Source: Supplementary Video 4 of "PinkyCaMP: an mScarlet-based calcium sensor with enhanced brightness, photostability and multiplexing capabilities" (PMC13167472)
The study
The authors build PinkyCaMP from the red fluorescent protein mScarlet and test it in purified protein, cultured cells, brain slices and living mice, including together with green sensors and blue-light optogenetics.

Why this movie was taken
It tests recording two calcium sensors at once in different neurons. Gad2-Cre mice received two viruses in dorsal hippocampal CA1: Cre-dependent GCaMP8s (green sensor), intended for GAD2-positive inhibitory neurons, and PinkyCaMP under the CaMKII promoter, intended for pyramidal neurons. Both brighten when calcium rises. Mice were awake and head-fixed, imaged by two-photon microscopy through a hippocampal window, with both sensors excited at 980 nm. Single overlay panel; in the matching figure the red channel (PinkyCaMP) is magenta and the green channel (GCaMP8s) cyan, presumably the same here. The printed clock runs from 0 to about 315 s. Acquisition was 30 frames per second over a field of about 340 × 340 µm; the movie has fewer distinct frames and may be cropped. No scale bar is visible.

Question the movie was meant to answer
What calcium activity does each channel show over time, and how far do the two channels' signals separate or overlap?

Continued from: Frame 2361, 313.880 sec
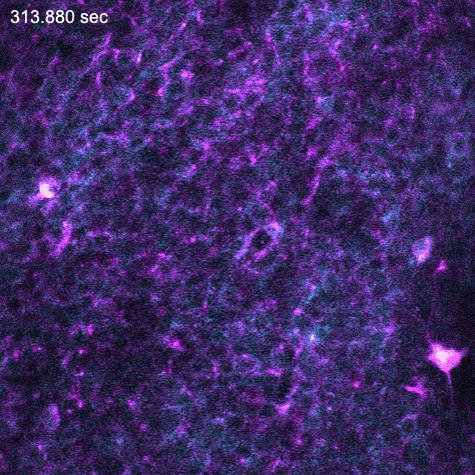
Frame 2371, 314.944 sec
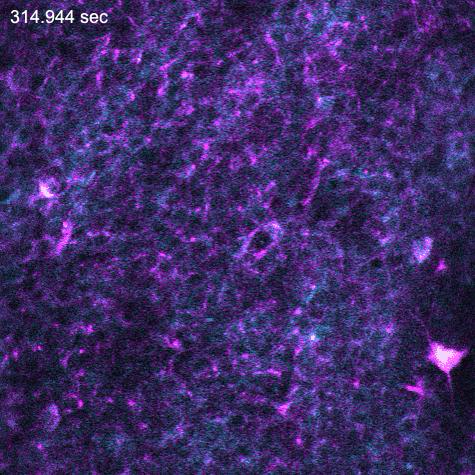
The burst in the far-edge compact structure is already fading. It shrinks and dims by 314.4 s and is reduced to a bright crescent by 314.9 s, with GCaMP8s falling faster than PinkyCaMP, as expected if calcium extrusion now outpaces entry. A dark-centred ring appears beside the crescent, so it may be one side of a soma or a process lying against one, although a slight focal shift could also reveal that ring. Two GCaMP8s-weighted neurite segments nearby become visible only in the last frame with little PinkyCaMP, possibly interneuron processes starting to fire.

The triangular neuron stays near saturation, with its lower process lit and the thin upper one traceable farther, so its spike train probably continues. The oval soma stays near rest alongside it, without renewed firing.

The small round cell at the end of the large ringed soma fades further in both channels, completing a transient of about two seconds. The rest of the ring is unchanged, so the calcium entry was in the neighbouring cell.

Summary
In CA1 of this awake mouse, spikes open voltage-gated channels, and the entering calcium brightens PinkyCaMP or GCaMP8s until pumps and exchangers clear it. A small set of neurons fired in bouts lasting from under a second to tens of seconds against a mostly steady neuropil. Beside the dim tissue edge, the oval neuron started bouts near 8, 40, 47, 81, 127, 176, 206, 232 and 305 s, with brief bursts at 158 and 268 s and lulls of up to about 35 s. The triangular neuron fired more often, usually every 5-20 s, and was near display saturation at the end. The lower-corner neuron fired from 6 s onward, including 48-52, 99-105, 193-209, 228, 262-268 and 303 s. The small soma by the persistent dual-signal spot gave short bursts from 4.8 s, most often at 135-180 s. Putative pyramidal structures brightened mainly in PinkyCaMP, among them the low cell (2.7, 69, 96-99, 277, 294 s) and two somata with GCaMP8s nearly flat. Oval and triangular activity was no more related than expected by chance (correlation 0.09; 9 of 11 oval onsets within 4 s of a triangular one, about 7 expected), so largely separate drive fits best.

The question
The movie answers this partly. The channels separate cleanly in some cells: PinkyCaMP rises with GCaMP8s flat in the low cell, a small ringed soma (121, 185, 201 s) and the neurite's patch (186, 253, 273 s), and nearly so in a far-edge soma (25, 129, 287 s), while a GCaMP8s patch flashes at 134 s with PinkyCaMP flat. Neither channel therefore bleeds wholesale into the other. They overlap in the oval, lower-corner and small somata, also before saturation, so these probably hold both sensors. Of the 15 strongest GCaMP8s-active sites, about 12 also brightened in PinkyCaMP. The triangular cell is PinkyCaMP-weighted; its GCaMP8s-channel signal is clear only where PinkyCaMP saturates, so slight crosstalk remains possible there. Separate channels and single-sensor controls are still needed.

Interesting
1. Most strongly active neurons brighten in both channels. In the companion movie listed as both sensors in the same neurons, none of the 15 strongest sites of either sensor brightened in the other. This is the reverse of what the two descriptions predict, so the files may have been exchanged, which would make dual signal here intended. Otherwise CaMKII-promoter leak is needed; such viruses labelled 0-35% of hippocampal interneurons, depending on type and construct (PMC10088982). Confidence is high in dual signal, moderate in the exchange. Test by checking the files against the raw data, and with GAD staining.

2. The oval and triangular neurons look alternating in sparse samples, yet at full sampling they overlap (47, 176, 206 and 304-307 s) and show no reliable coupling. They probably receive separate, occasionally shared drive; confidence is moderate. Test by correlating traces with running, pupil size and local field potential, and by paired recordings in slices.

3. Thin neurites fill during strong bouts and darken before their somata: the oval cell's neurite was nearly dark by 12 s while its soma was still at the display ceiling (triangular cell 293-295 s). Larger membrane area per volume could speed clearance, or spikes might stop invading them; confidence is moderate, because soma saturation hides its early decay. Test with unsaturated multi-plane imaging and slice recordings with evoked spike trains and blocked extrusion.

